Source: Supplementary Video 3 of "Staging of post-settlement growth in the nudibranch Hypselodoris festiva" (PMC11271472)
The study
The authors rear the sea slug Hypselodoris festiva in the laboratory from eggs to adults, in antibiotic-treated filtered sea water at 22°C, and use external features of the living animals to divide growth after settlement into stages.

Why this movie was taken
It is part of the basic description of the first juvenile stage, J1 (about 25 days after hatching). It shows one live, untreated juvenile in a single view. There is no stain or fluorescent marker, so colours are those of the animal and its surroundings in ordinary light; by the methods, animals of this size were filmed through a stereomicroscope. A label with two arrows in the opening frame marks the rhinophores, a pair of chemosensory organs near the front end of the body. Juveniles were kept in dishes with pieces of the sponge Dysidea; the paper does not say what the surrounding material in this view is. No clock or scale bar is visible in the frames supplied, and the frame interval and playback speed are not stated.

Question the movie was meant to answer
What do the rhinophores look like at this stage, and what, if anything, do they do in the living animal?

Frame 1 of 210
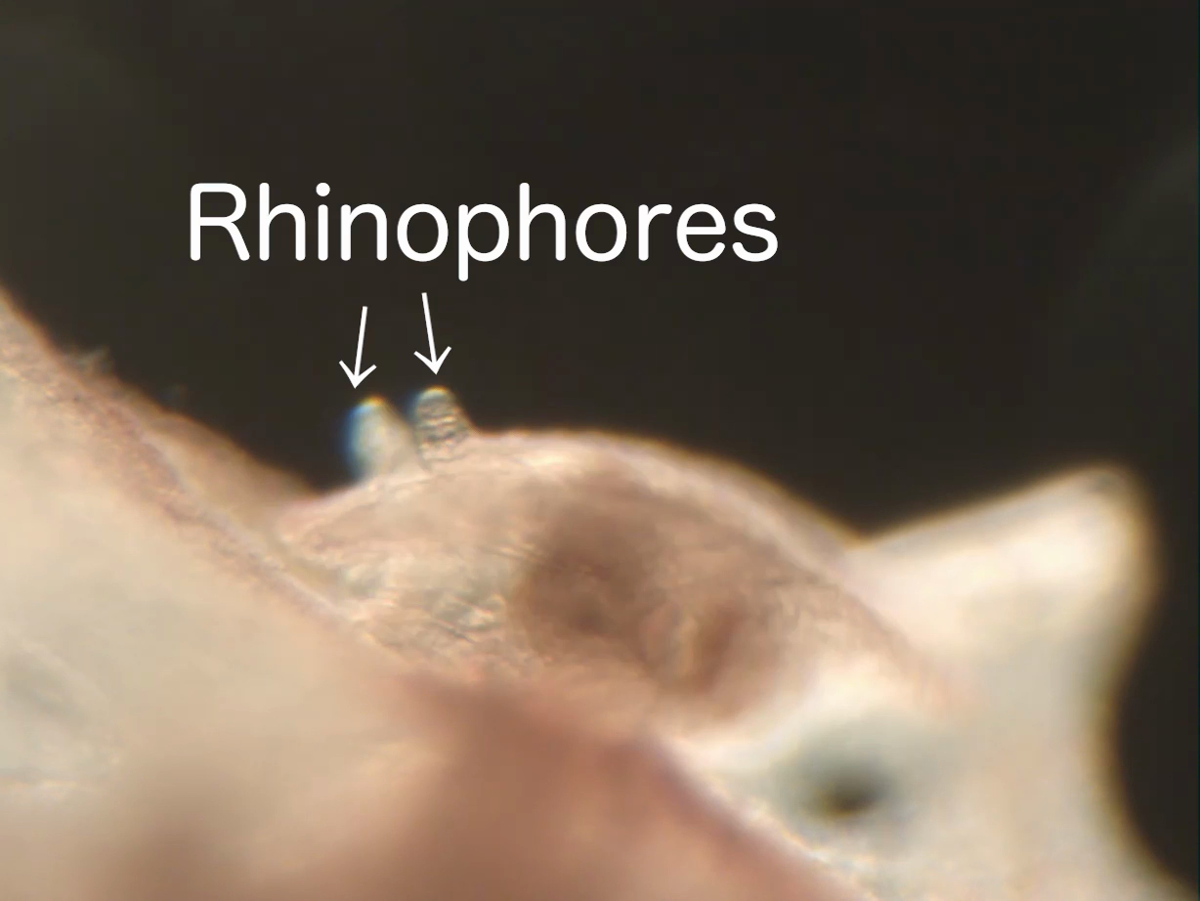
The animal is a J1 juvenile *Hypselodoris festiva*, a young sea slug that has finished metamorphosis and now lives on a surface. Its rhinophores are paired head tentacles. In adult dorid nudibranchs they carry sensory epithelium, often enlarged by stacked lamellae, which samples dissolved odours and sends signals through the rhinophoral nerve toward the cerebral ganglia. From other sea slugs, body-fluid pressure is thought to hold such tentacles out, while muscle shortens and withdraws them. The movie asks how much of this form and movement exists at J1.

At the start both rhinophores are extended, standing as short, blunt, translucent pegs from the dorsal surface near the front, so the head end is identified by them. The sharper one has several transverse ridges; these could be early lamellae or wrinkles in a partly shortened stalk, and only a change in length would help separate the two. The other looks smooth, but it lies out of focus, so its surface cannot be compared. The low, domed body is translucent enough to show a dark internal mass behind the head, probably the digestive gland. The animal is pressed against paler, porous material, possibly its sponge food. The extended tentacles suggest an undisturbed animal, but one frame cannot show sensing or movement.

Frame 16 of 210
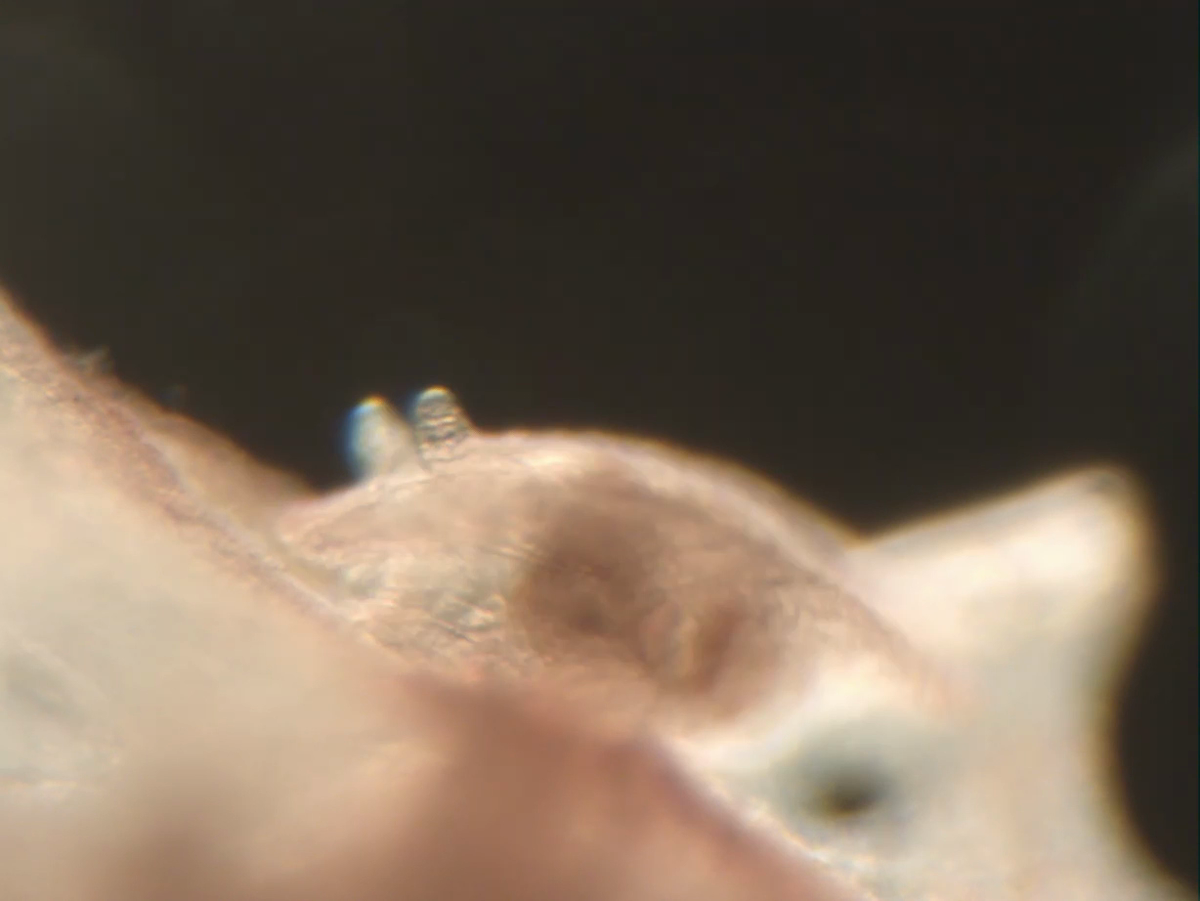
The juvenile is shown with both rhinophores extended, but this interval gives no evidence about what it does with them. The same picture is held throughout and only the label disappears at the end, so even the soft mantle edge and the dark internal mass show no change. The unchanging posture therefore cannot be read as the animal keeping still, or as proof that it does not sweep or flick its tentacles. At the moment caught here, body-fluid pressure is probably holding the tentacles out with the retractor muscles relaxed.

Because there is only one moment to look at, the transverse ridges of the sharper rhinophore cannot yet be assigned to early lamellae or to wrinkles of a partly shortened stalk. Sensing through the epithelium could also go on without visible movement, so a rhinophore that does not move is not necessarily an inactive one.

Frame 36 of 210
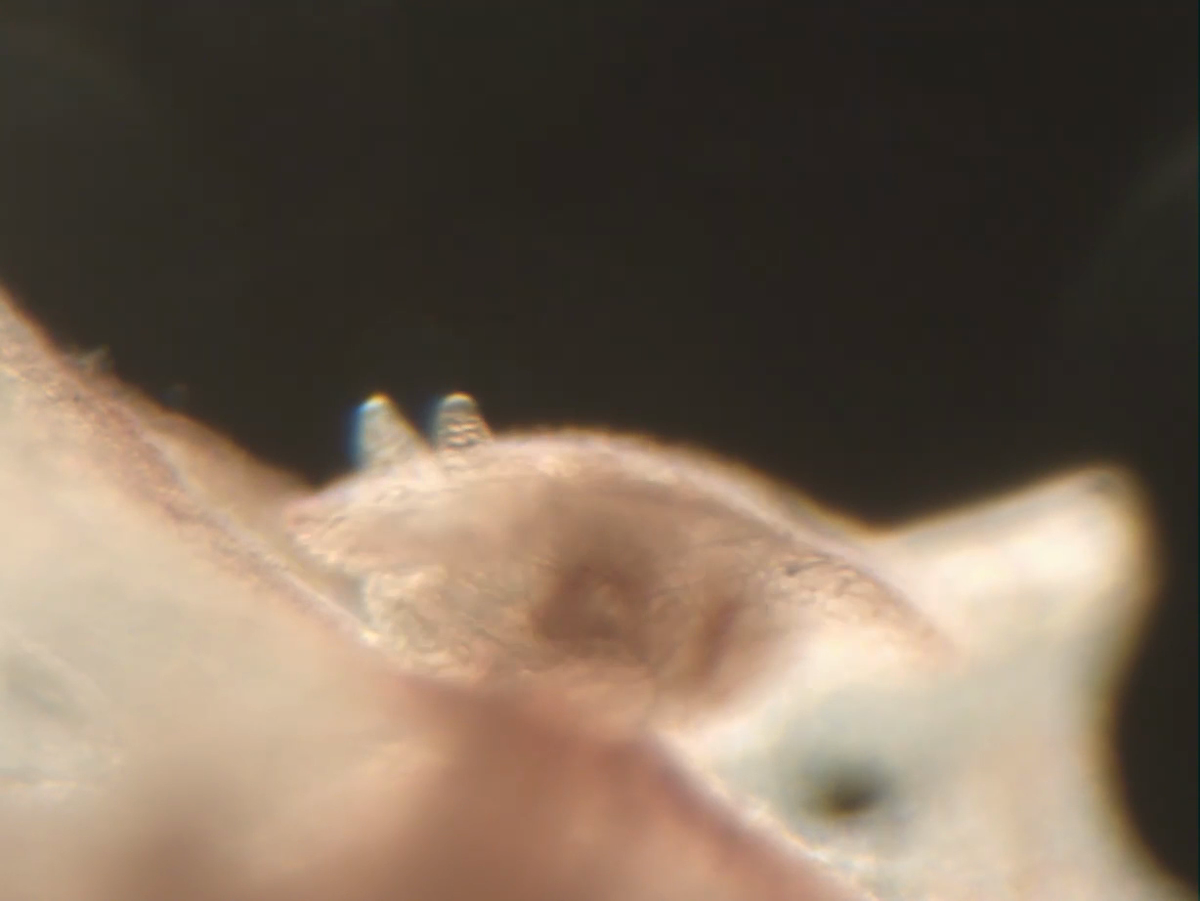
The juvenile is now moving its front end and trunk, most likely turning or rolling slightly by contracting body-wall and foot muscle. The material around it stays fixed while the rhinophore tips gradually move apart. The pair edges slightly forward, then both shift back toward the trunk, the sharper one further. Behind the head, the dark mass narrows in outline and a second dark band replaces a pale streak beside it, as if lobes of the probable digestive gland were being displaced or seen from a new angle.

Both rhinophores stay extended, with no withdrawal or flick. The wider spacing could come from independent bending, but a head turn carrying both tentacles explains it together with the internal changes. The sharper one looks a little shorter, which tilting or partial sinking of its base could also produce. Its ridges persist, which mildly favours real surface structure, but does not establish lamellae. Whether this movement serves odour sampling is unknown.

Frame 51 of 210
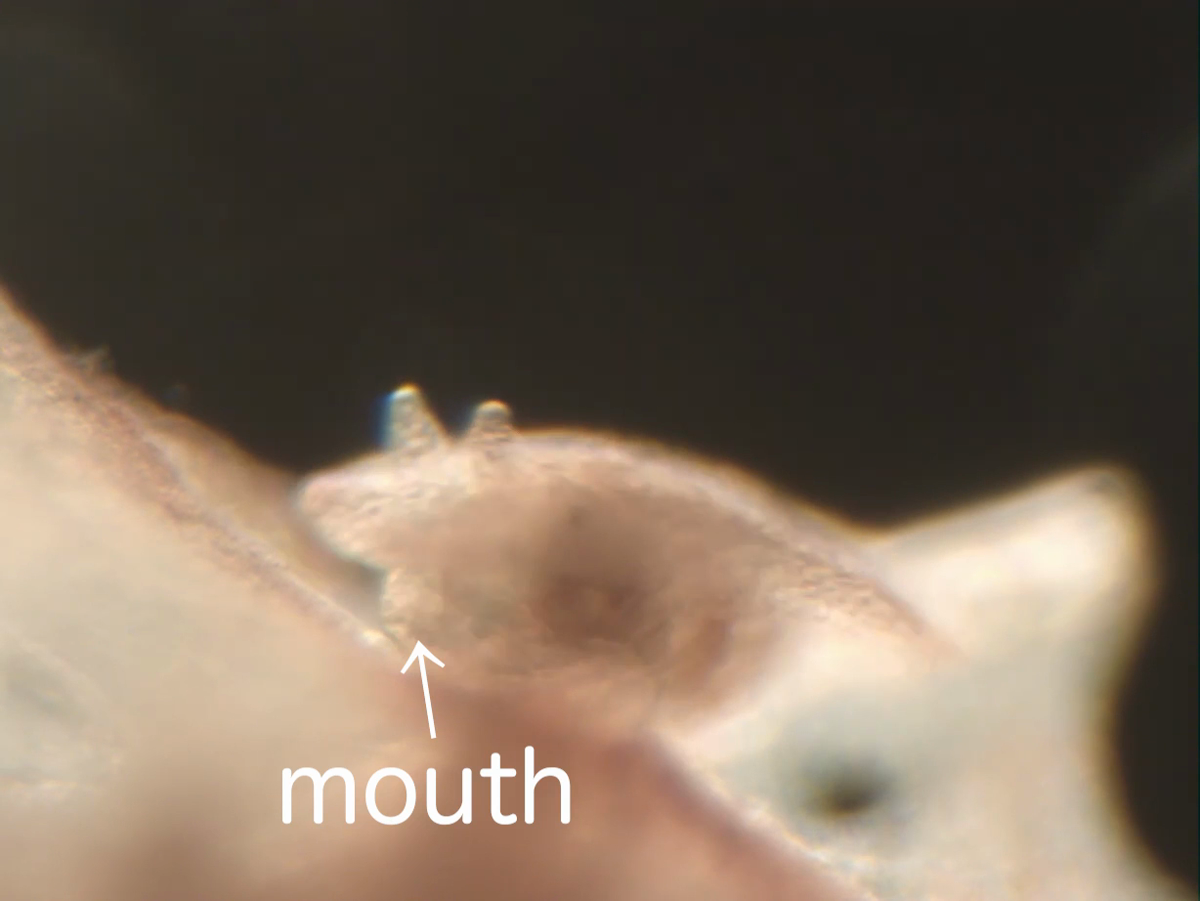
The juvenile is drawing its head back and slightly lifting the front edge of its mantle, probably by contracting body-wall muscle while the rest of the body stays in place. The movement builds gradually and is most obvious at the end, when the cleft under the mantle edge has widened. This exposes the mouth region, now labelled, as a pale, rough-surfaced lobe close to the underlying material. Dorids of this kind rasp sponge with a radula, so the position would suit feeding or probing, but no radula or bite is visible, and a simple postural adjustment explains the movement equally well.

Both rhinophores travel back with the head, keeping nearly the same spacing, while one tip rises and the ridged one sinks. That supports a head roll carrying them passively, rather than independent bending. Neither withdraws. The ridged one projects less, though its tilt or a sinking base could account for this, so its ridges remain unassigned.

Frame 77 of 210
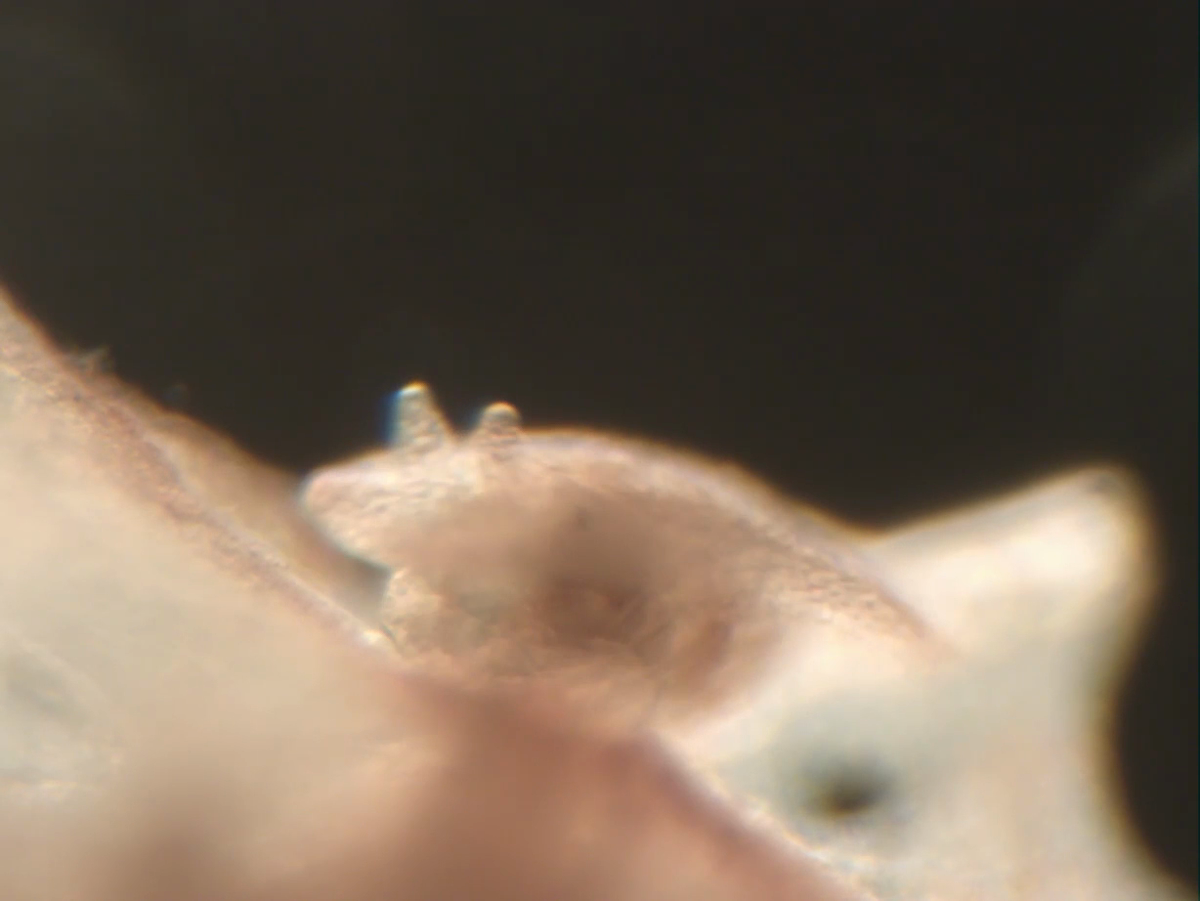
The juvenile is shown with its head lifted and its mouth against what is now labelled as the sponge surface. That label settles the earlier doubt about the material beside it, although not the sponge species. One picture is held while the labels come and go, so it should not be read as a feeding pause or as evidence that the rhinophores are still.

When movement resumes at the end, the mantle front and both rhinophores shift slightly back together, while the lower edge of the mouth region stays close to the sponge. Body-wall muscle is probably drawing the head back over a mouth that stays nearly in place. This fits mouth-to-sponge contact during feeding or probing, but no radular stroke or tissue removal is visible. The rhinophores remain extended at similar spacing and length, again consistent with being carried by the head.

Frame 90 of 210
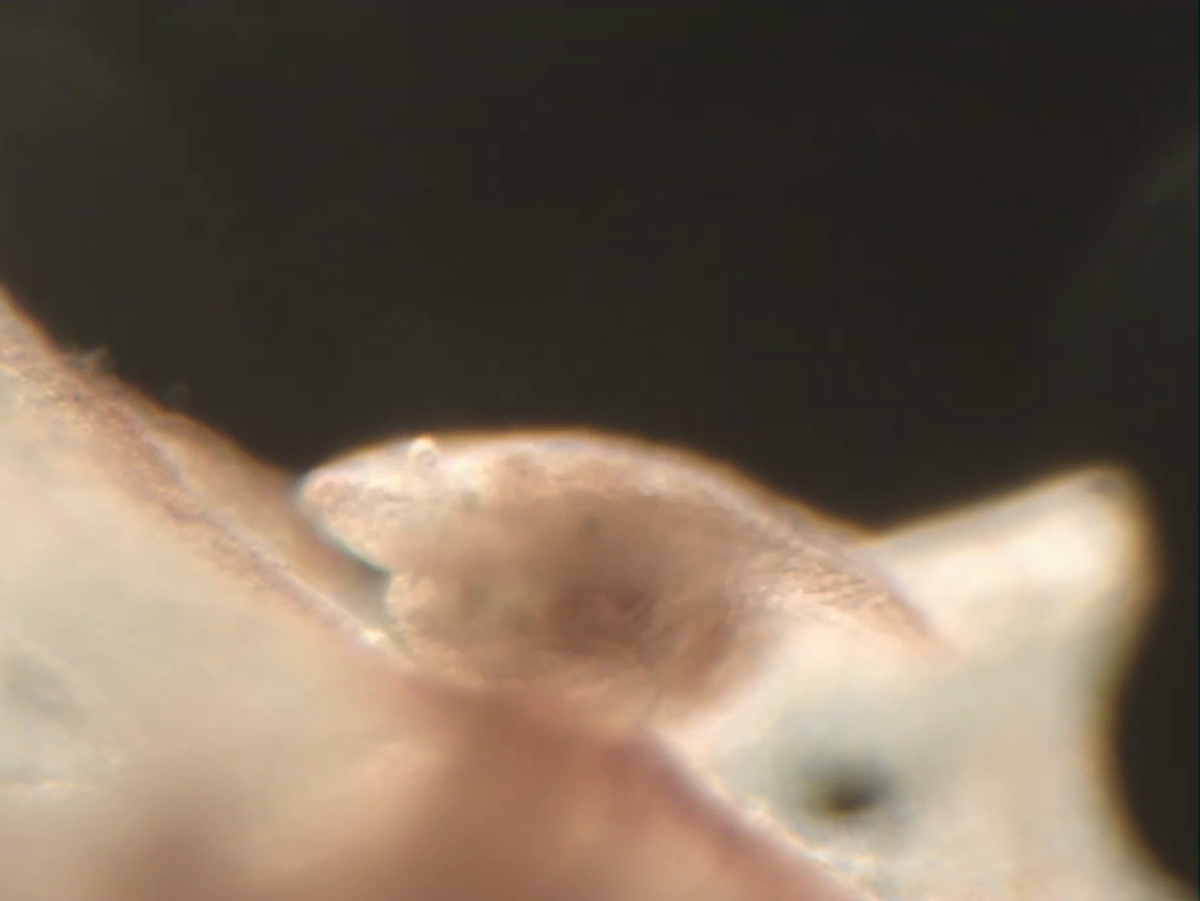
The juvenile pulls in both rhinophores, the first clear withdrawal in the movie. Between one distinct view and the next, the front tentacle loses about three fifths of its visible height and the ridged one about three quarters; one view later the front one is a small rounded knob at the mantle surface and the ridged one no longer projects. The two therefore go in together. The movie shows so few separate moments of this that it cannot say whether the pull is fast or slow, or whether it eases off. The mantle outline, mouth region and dark internal mass barely move, so head rolling cannot explain the loss as it could the earlier shifts. J1 rhinophores can therefore be actively retracted.

Retractor muscle probably contracts and displaces body fluid from the tentacles, under paired motor control. In adult dorids the rhinophores withdraw into pockets. The sinking here suggests a similar recess, but no pocket rim is resolved. The mouth stays near the sponge, so this is a local response rather than whole-body contraction. No trigger is visible, leaving protective withdrawal or spontaneous activity possible. The ridges are now hidden, and their identity remains open.

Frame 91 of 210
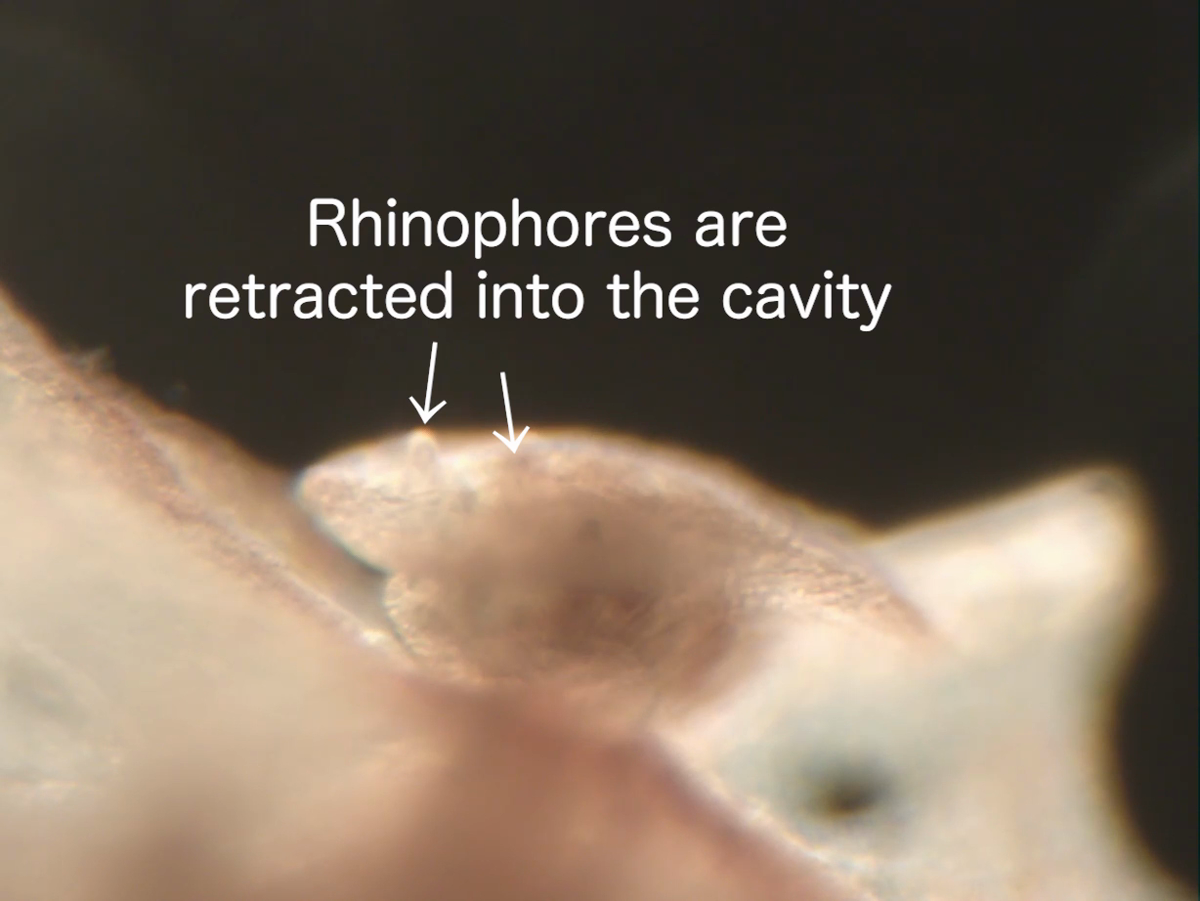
The juvenile still has both rhinophores withdrawn, but the picture has switched to another moment of the retracted state, in which the front tip looks slightly different. The compact knob of the previous frame is now a softer tip whose outline continues a little way down into the translucent tissue as a short column, so the tip may not be fully enclosed. At the other marked site nothing projects above the mantle, and the body has hardly moved. A small adjustment of the tentacle within its recess would explain this, although the labelled still may have been taken from elsewhere in the recording, so its place in time is uncertain.

The authors' label says the rhinophores are retracted into "the cavity", which supports the earlier suggestion of a recess like the rhinophoral sheath of adult dorids (described for Cadlina, PMC7710686). By their reading, a J1 animal already has both the retractor machinery and a space to receive the tentacle, though the rim is still not resolved. Housing the tentacles this way would probably shield their sensory epithelium while reducing its exposure to moving water, though neither effect is tested here.

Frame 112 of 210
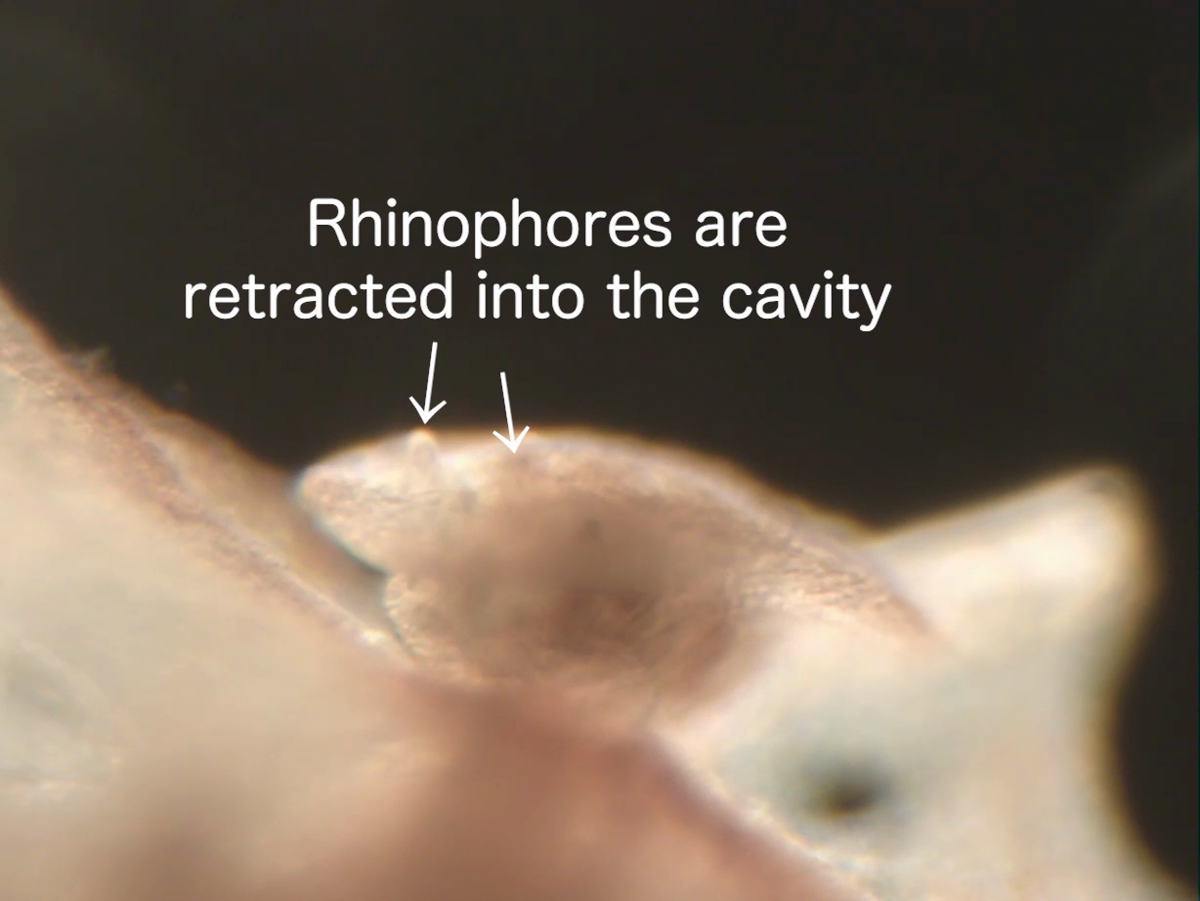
The juvenile shows no visible change over this interval: both rhinophores stay withdrawn, the front one still a small rounded knob at the mantle surface and the other with nothing projecting, while the mantle edge, mouth region and dark internal mass all keep their place. Because the label stays up throughout and even the soft body edge does not shift, this is most likely another held frame, so it says nothing about how long the retractor muscles stay contracted or whether the animal was about to re-extend.

What the pause does give is a steady view of the retracted state. The front tip remains level with the mantle rather than buried, so withdrawal at this moment looks incomplete on that side, or the recess is too shallow to hide the whole tentacle. Re-extension, when filming resumes, would be the test of whether the retraction is readily reversible.

